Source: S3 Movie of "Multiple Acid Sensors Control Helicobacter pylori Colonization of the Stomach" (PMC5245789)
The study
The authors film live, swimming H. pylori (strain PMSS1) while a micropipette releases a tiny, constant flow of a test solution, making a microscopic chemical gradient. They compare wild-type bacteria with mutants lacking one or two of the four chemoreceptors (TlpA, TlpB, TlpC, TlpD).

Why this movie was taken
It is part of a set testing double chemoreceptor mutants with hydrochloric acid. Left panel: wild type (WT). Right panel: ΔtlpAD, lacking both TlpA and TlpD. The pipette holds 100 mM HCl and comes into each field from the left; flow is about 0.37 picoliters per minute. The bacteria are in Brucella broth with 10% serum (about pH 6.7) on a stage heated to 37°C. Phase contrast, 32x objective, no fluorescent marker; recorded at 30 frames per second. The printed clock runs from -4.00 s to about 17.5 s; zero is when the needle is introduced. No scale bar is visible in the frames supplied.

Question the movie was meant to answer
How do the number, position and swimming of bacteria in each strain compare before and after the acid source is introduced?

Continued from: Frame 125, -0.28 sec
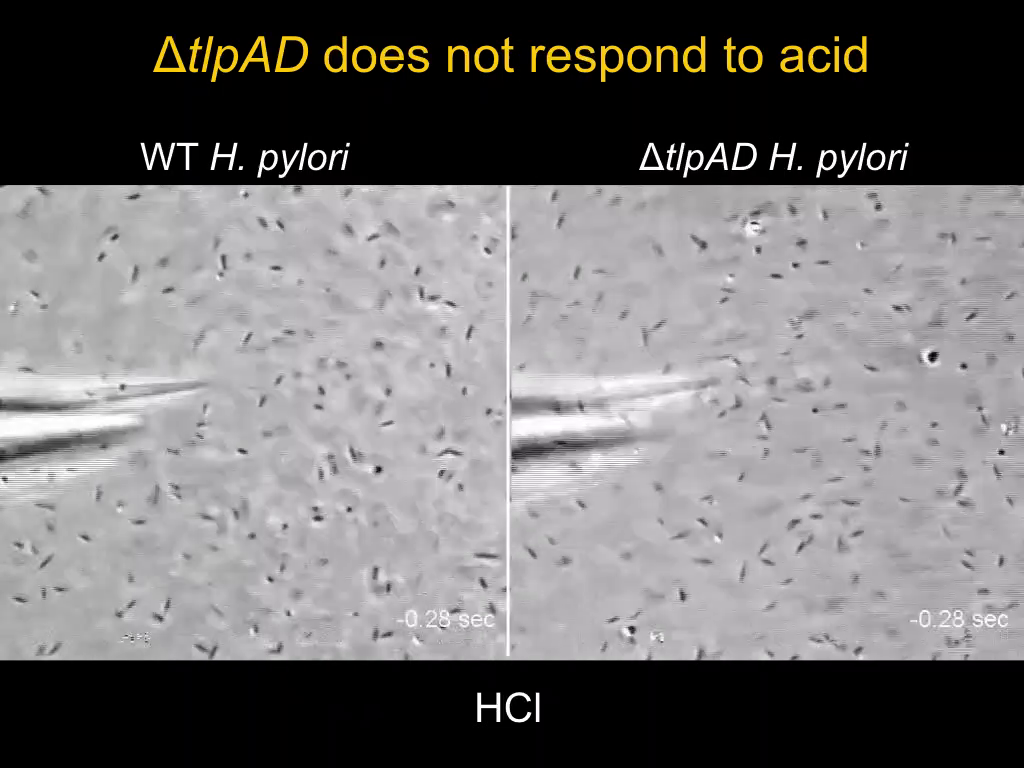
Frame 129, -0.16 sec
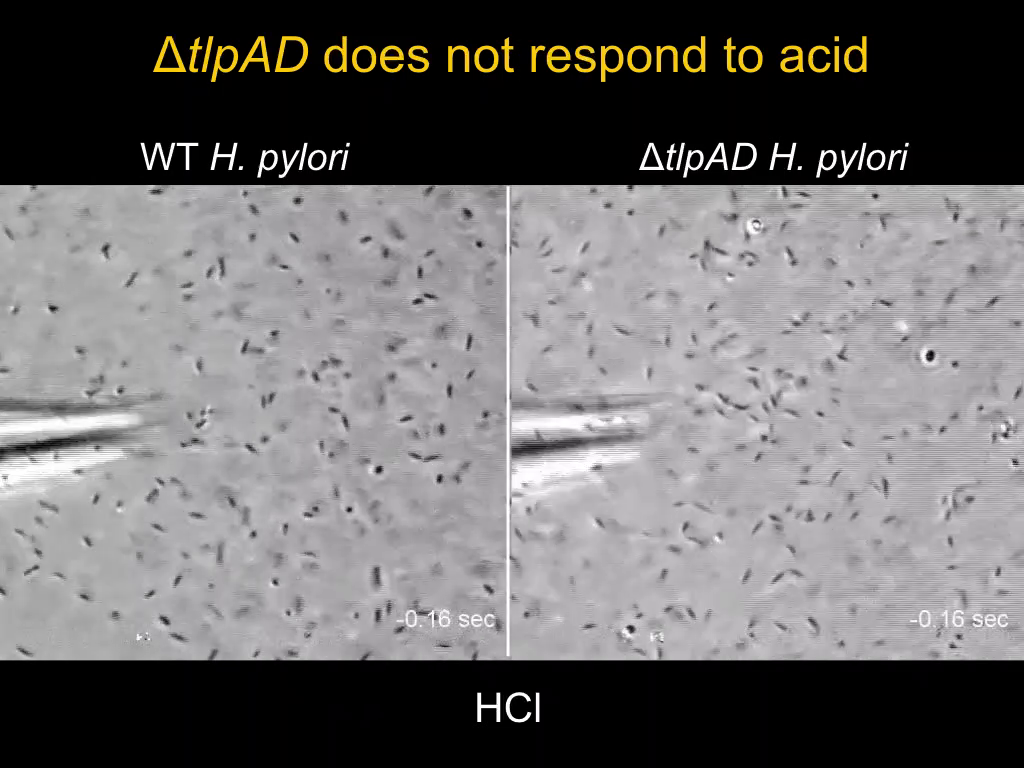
Neither strain shows acid escape, and the source is still moving: both needles draw back by roughly another two or three body lengths and their tips blur. Protons are therefore probably being released from a shifting point, without yet building a stable gradient.

In wild type, a small group of rods just beyond the tip stays put while the needle retreats, so the cells are neither dragged along by it nor fleeing it. Farther out, two pairs of wild-type rods briefly line up end to end and shift by about a body length or less, while the dark compact body below them stays fixed. This fits chance encounters between swimmers, though a pair could also be dividing cells.

ΔtlpAD rods now look more crowded ahead of their tip. Much of this appears within about 60 ms, so refocusing plus random swimming explains it better than attraction. The large dark body there remains fixed, again arguing against bulk flow. The crowding cannot yet be credited to losing TlpA and TlpD.

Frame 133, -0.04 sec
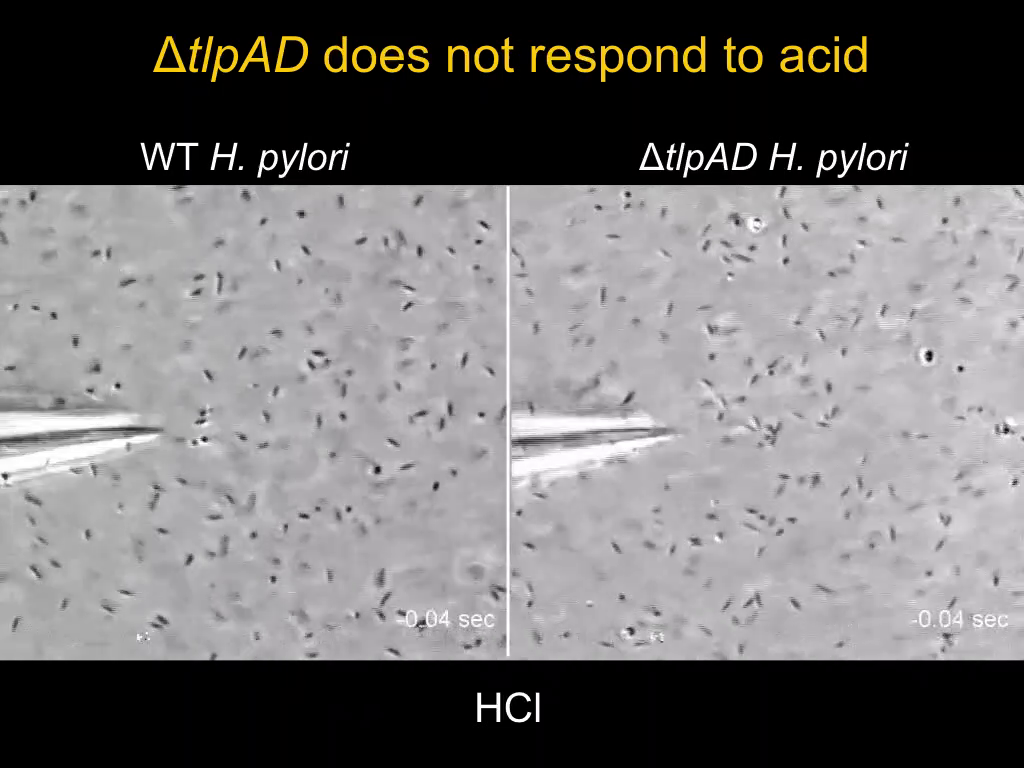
Neither strain is escaping acid yet, but the source has probably stopped moving. Both tips now hold nearly the same position and come back into focus, so protons can begin building a steadier gradient from a fixed point just as the clock nears zero. Broth buffers probably still confine the strongest pH drop to the tip's surroundings.

In wild type, the small group just ahead of the tip persists with only slight rearrangement, although rods elsewhere move freely. These cells are probably slow, stuck or loosely attached to one another, so they would be a poor test of repulsion if they stay.

ΔtlpAD cells ahead of their tip reshuffle, and the crowd loosens into scattered rods and a compact knot that holds its place over the last 60 ms. That loosening supports chance encounters and refocusing over attraction. The large dark body remains fixed, so flow is not dispersing them. Headings stay mixed in both strains, with no cleared zone.

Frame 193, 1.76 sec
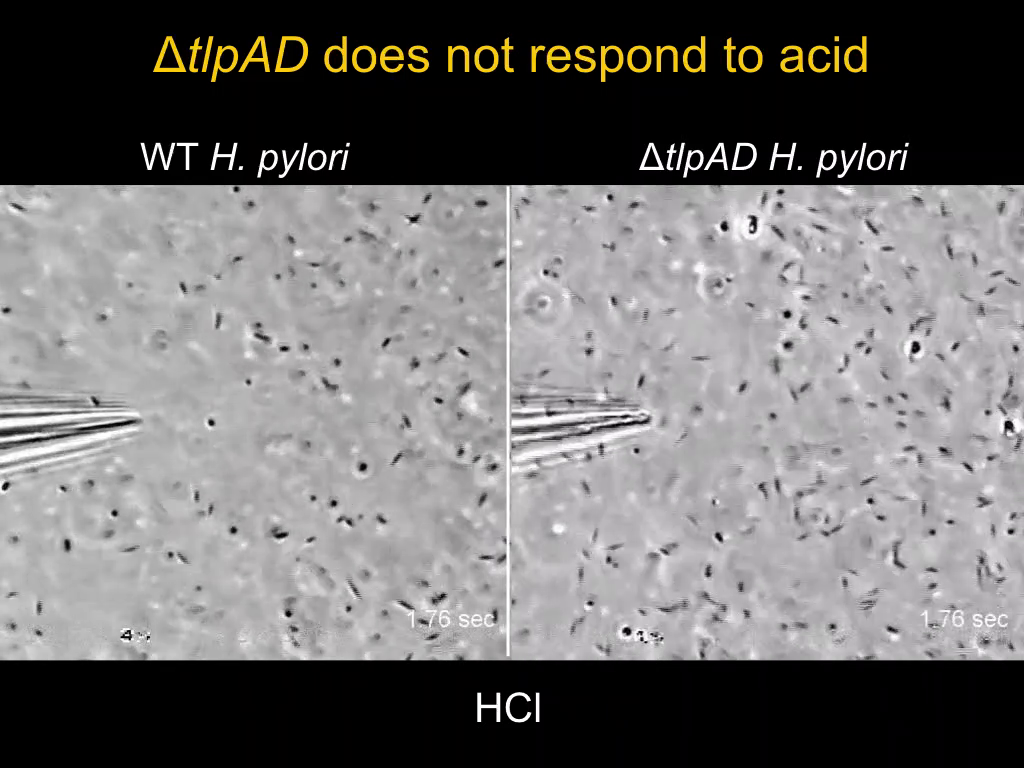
Wild-type cells have begun to escape the acid, while ΔtlpAD cells mostly have not. Wild-type rods still surround the tip at 0.26 s, but they thin out by 0.56–0.86 s, leaving a nearly empty zone several body lengths deep by 1.76 s. They leave by swimming: from about 0.2 s, wild-type rods that can be followed within 80 µm of the tip move away from it at roughly 12 µm/s on average, and three-quarters head outward, whereas before acid their average was near zero. Passive bodies meanwhile creep slowly the other way, so flow cannot have carried the swimmers off. Probably, rising acid raises CheA activity and CheY-P, so cells heading inward reverse sooner.

ΔtlpAD rods show no clear change in outward movement and remain beside the needle and ahead of it with mixed headings. Within about 12–36 µm of their tip they do thin to just over half their earlier density, so a weak response, local acid damage or a focus effect is possible. Focus shifts near 1 s, but wild-type thinning started earlier. TlpB, reported elsewhere to sense acid, and TlpC apparently do not suffice for a comparable early response.

The wild-type group I called slow or stuck had dispersed by about 0.3 s, so it was probably motile.

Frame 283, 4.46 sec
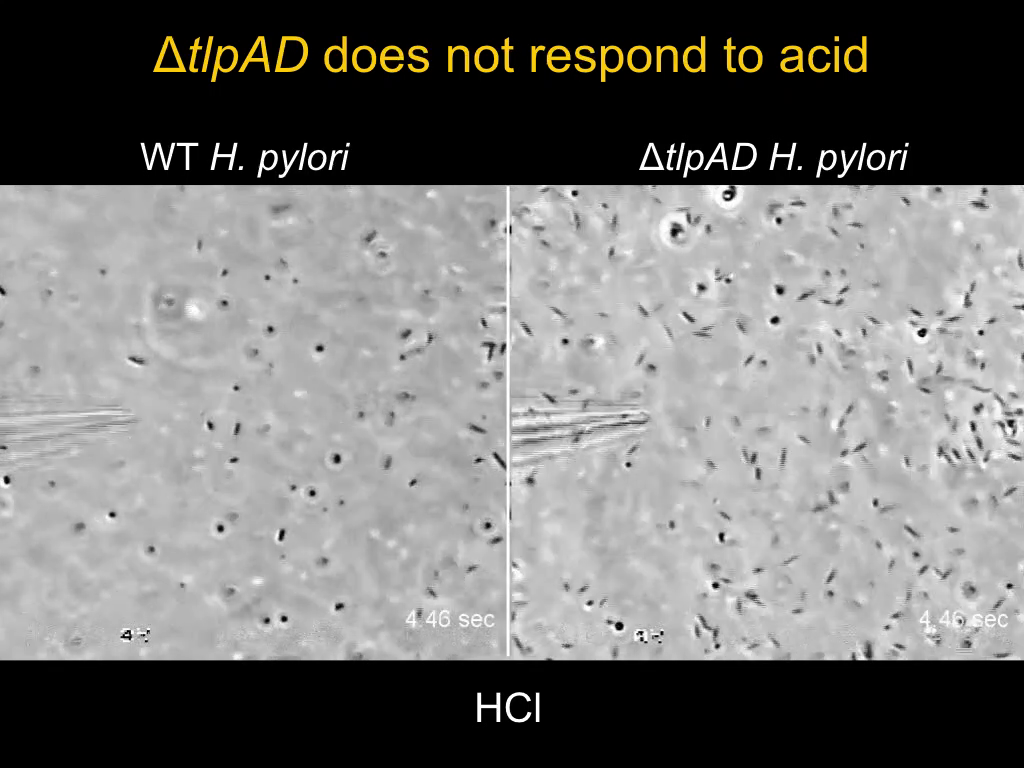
Wild-type cells keep leaving the acid, and the depletion now reaches well beyond the tip. Swimming rods become scarce across the needle side of the field and are commoner at its far edge, while many of the cells left behind are compact bodies. Several of these, including the one ahead of the tip, were already there at 1.76 s and barely move or creep slightly toward the needle side. They are probably non-motile, and outward flow would have pushed them away. The needle blurs, so focus may exaggerate the thinning, but the compact bodies stay sharp, which favours selective loss of swimmers. Acid may also have stopped some cells.

ΔtlpAD rods remain abundant and keep reshuffling with mixed headings, including a few body lengths from the source. The sparse patch just ahead of their tip persists, so a weak residual response through TlpB or TlpC, or local acid damage, is not excluded. Rods gather around a distant clump by 4.46 s, perhaps by chance.

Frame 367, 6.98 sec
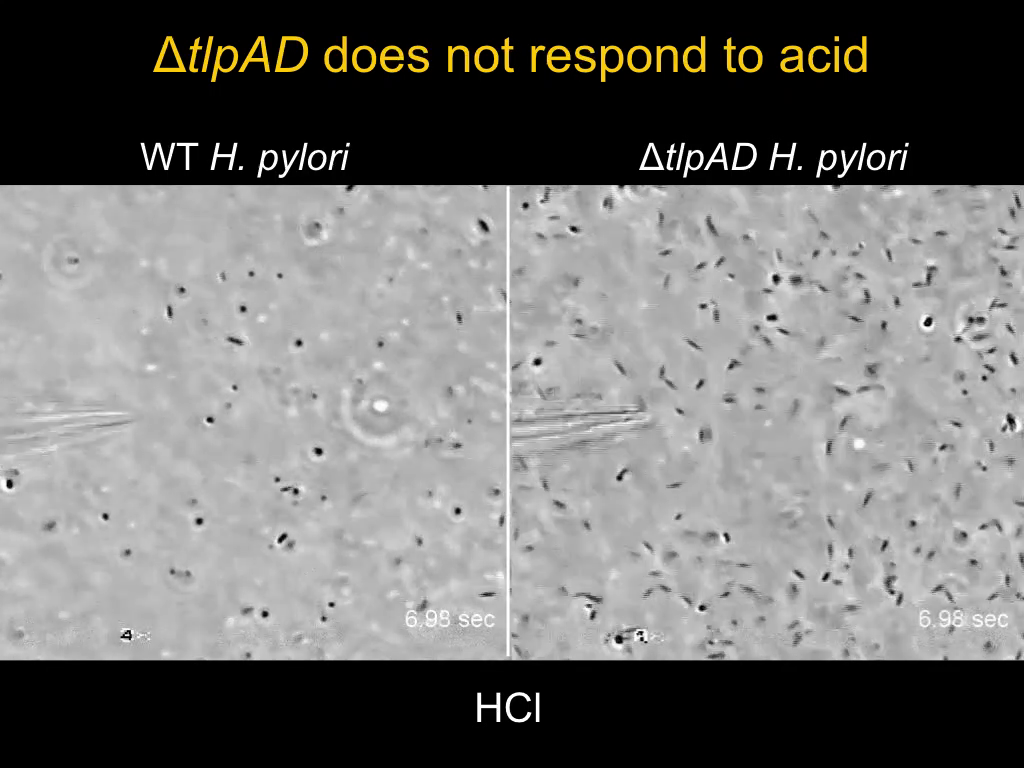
Wild-type escape is now nearly complete, while ΔtlpAD cells keep exploring acidified broth. Even the far edge of the wild-type field has lost most of its swimming rods, leaving mainly compact bodies. Several of these move slowly in the same direction, toward the needle side, at a median of about 3 µm/s, consistent with passive, non-motile cells in a weak background current. A similar drift was already present before the acid. That current runs against the clearing, so it cannot have flushed swimmers from the source. The field stays empty probably because acid-sensing cells reverse before re-entering, though acid arrest of a few is still possible.

ΔtlpAD rods continue to reshuffle with mixed headings. Several lie 15–20 µm from the tip at 6.98 s, but this refilling is momentary: averaged over this interval, the mutant population 12–36 µm ahead stays at roughly half to two-thirds of its pre-acid density. Weak avoidance through TlpB or TlpC, local acid damage and a focus effect all remain possible. The gathering at the distant clump has loosened by about 5 s, as a chance encounter would. TlpB and TlpC therefore still do not support an obvious escape.

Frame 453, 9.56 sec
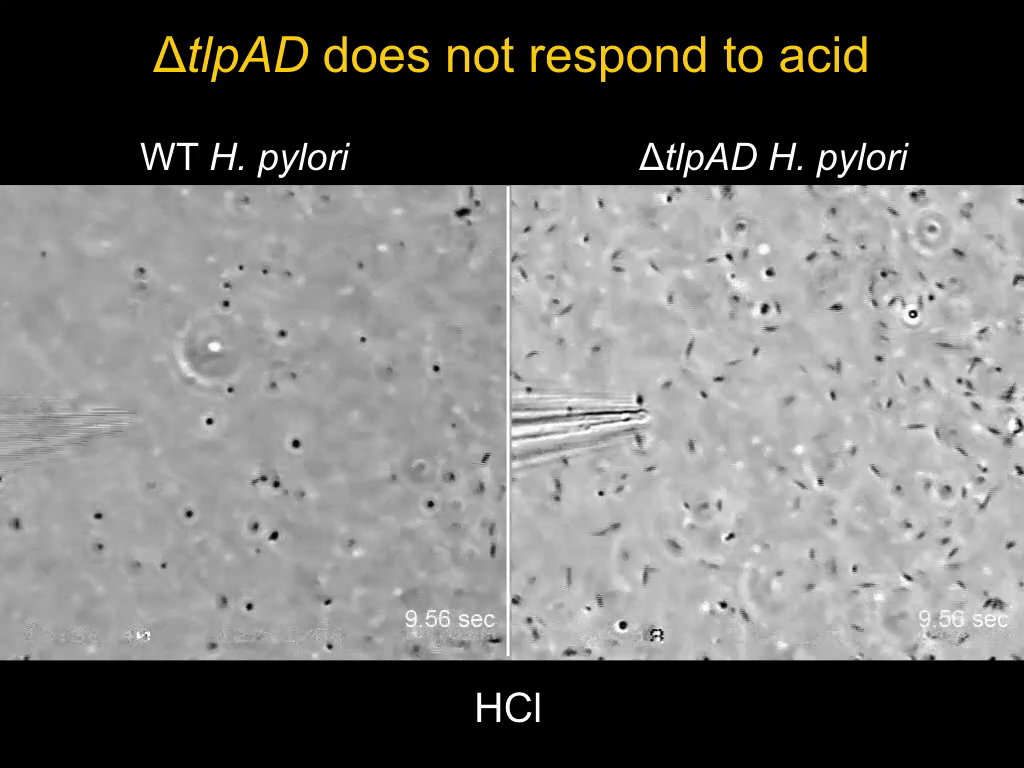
Wild-type cells stay out of the acid, while ΔtlpAD cells keep swimming in it. The wild-type field remains almost free of swimming rods, apart from a few at its far and upper edges, and the compact bodies drift slowly toward the needle side. Bodies at different focus move at unequal speeds, as passive particles would in a current that varies with depth. One ahead of the tip stays put and is probably stuck. The wild-type needle is blurred, so clearance at its exact depth is less certain.

Passive bodies in the ΔtlpAD field drift more slowly toward the needle side, about 1 µm/s against 2.5 µm/s in wild type, and an out-of-focus bright body there moves mostly sideways across the gradient. The currents therefore differ, but neither runs away from the needle, so flow cannot explain why wild type leaves and the mutant stays. With the mutant needle sharply focused, rods lie right beside its tip at 9.56 s, arguing against strong repulsion or rapid killing, and mutant rods still swim at about their pre-acid speed. They remain somewhat denser far from the source, so a weak bias through TlpB or TlpC, a focus effect or chance remains possible.

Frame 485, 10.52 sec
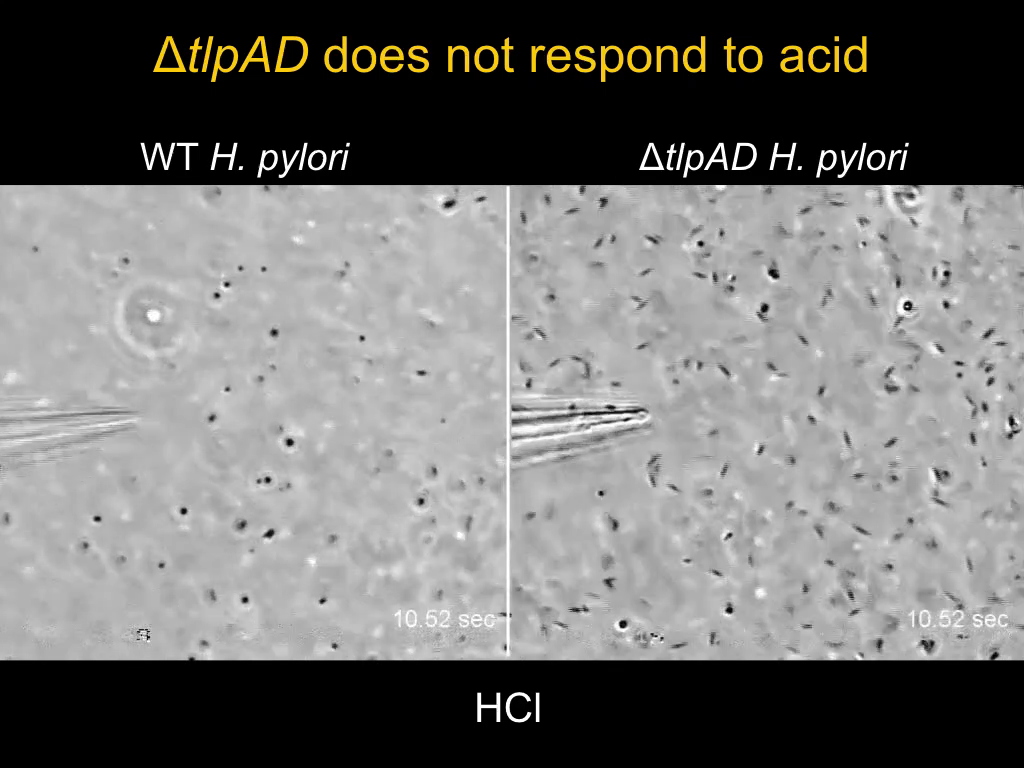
Wild-type cells still keep out of the acid, and this is now better supported: their needle briefly returns to sharp focus around 10.0–10.2 s, yet almost no swimming rods appear around the tip. The earlier clearance was therefore not just a mismatch in focus.

Most leftover wild-type bodies barely move or creep toward the needle side, while the large out-of-focus one drifts much faster, again like passive particles in a depth-dependent current. Two behave differently. One small body leaves a cluster and crosses several micrometres to a larger dark body in about half a second, so it may be weakly motile. Another lengthens, rounds up and lengthens again, so it is probably a rod tipping. I was thus too quick to treat all compact bodies as non-motile.

ΔtlpAD rods remain numerous and keep reshuffling with mixed headings. The rods beside their tip have gone and the patch just ahead is sparse again, so weak local avoidance or chance remains possible, without wild-type-like escape.

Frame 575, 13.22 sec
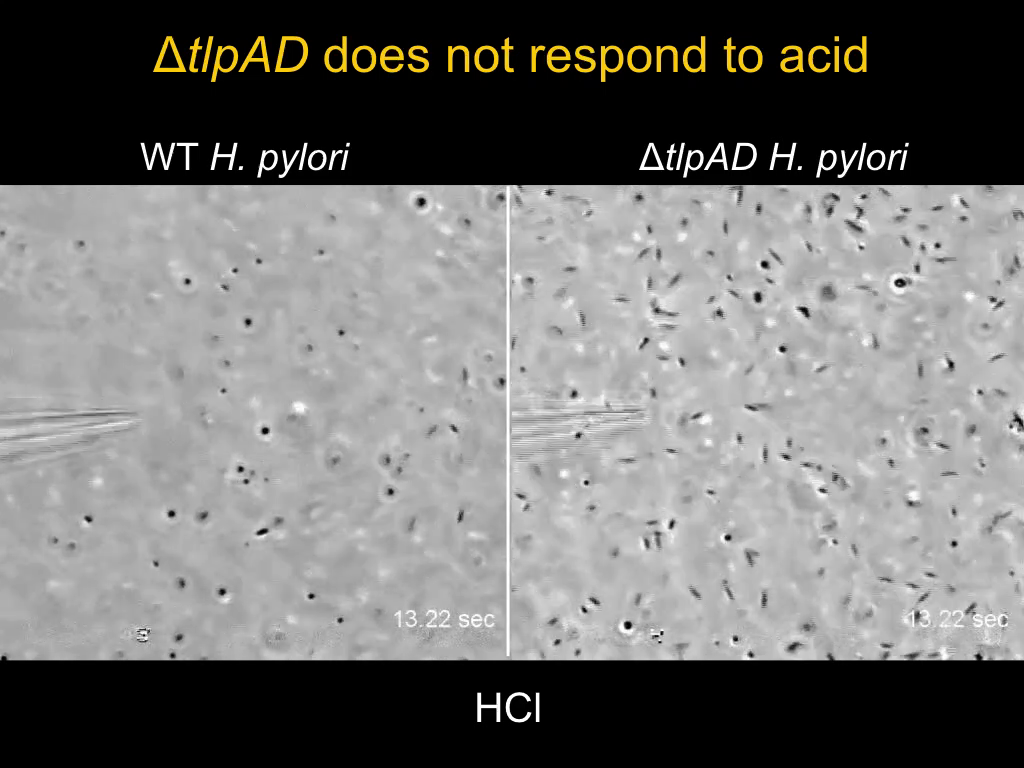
Wild-type cells keep swimming away from the acid, while ΔtlpAD cells keep moving through it. The wild-type field ahead of the tip stays almost free of swimming rods; the few that appear by 13.22 s lie mainly at the far side, where the proton gradient is probably weakest. Most leftover compact bodies slide a short way toward the needle side, keeping much of their spacing, and the large out-of-focus body travels past the needle and leaves the field. They still look like passive particles in a current running against the clearing. The prominent body ahead of the tip now drifts too, so if it is the one I called stuck, it was not firmly attached.

ΔtlpAD rods reshuffle with mixed headings around slowly drifting clumps. Several lie about 20–35 µm ahead of their tip at 13.22 s, although their needle is blurred, so these rods may be at another depth. Through the interval as a whole that zone stays thinner than before acid, at roughly half to two-thirds of its earlier density, so weak local avoidance, local damage or a focus effect is still not excluded. More than ten seconds of exposure has not slowed the mutant, which still swims at a median near 37 µm/s, so TlpB and TlpC probably fail to couple acid to an effective reversal bias here.

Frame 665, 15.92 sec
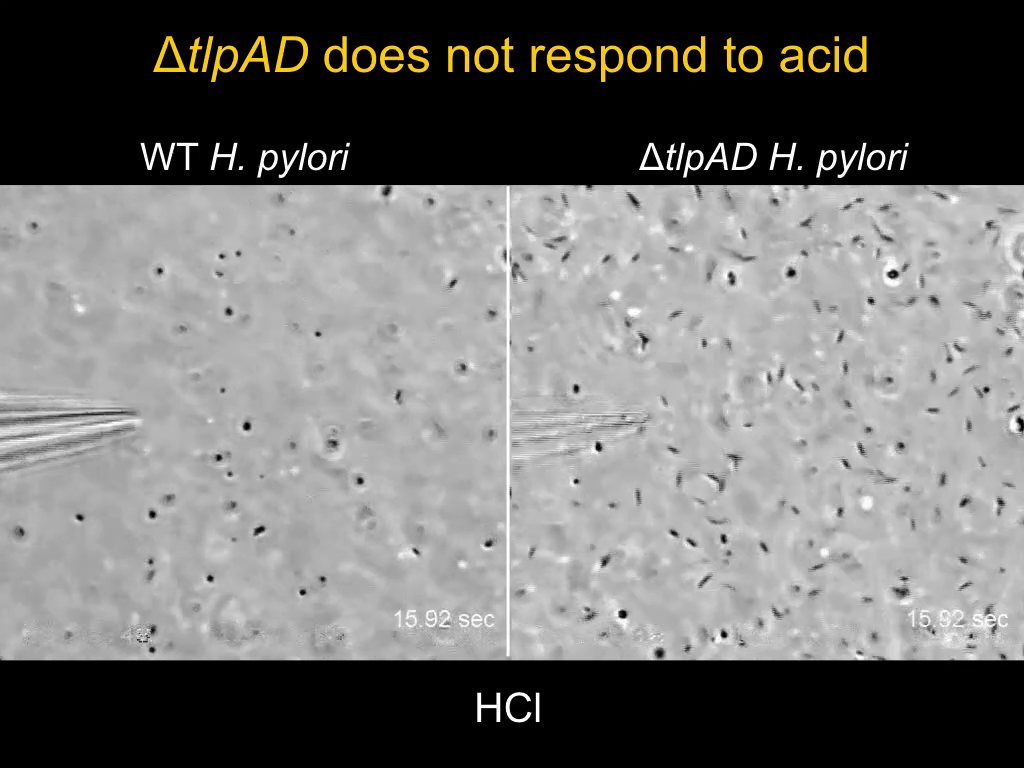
Wild-type cells continue to keep out of the acid, and ΔtlpAD cells continue to swim through it, so the contrast looks like a sustained state. The wild-type needle is sharp again by 15.92 sec, yet no clear swimming rods lie around its tip and only a few remain on the far side. This again argues that the clearing is not a focus mismatch. Most leftover compact bodies creep toward the needle side together, as passive particles would.

ΔtlpAD rods keep reshuffling with mixed headings. Several lie within a few body lengths ahead of their tip at 13.64 sec, when that needle is sharper, which answers my earlier doubt about depth. The patch ahead later thins and partly refills, so weak avoidance is not excluded. One compact mutant body appears to move several micrometres against the drift, then creep back with it; it is probably nudged by swimmers or weakly motile. TlpB and TlpC probably still give no effective escape signal.

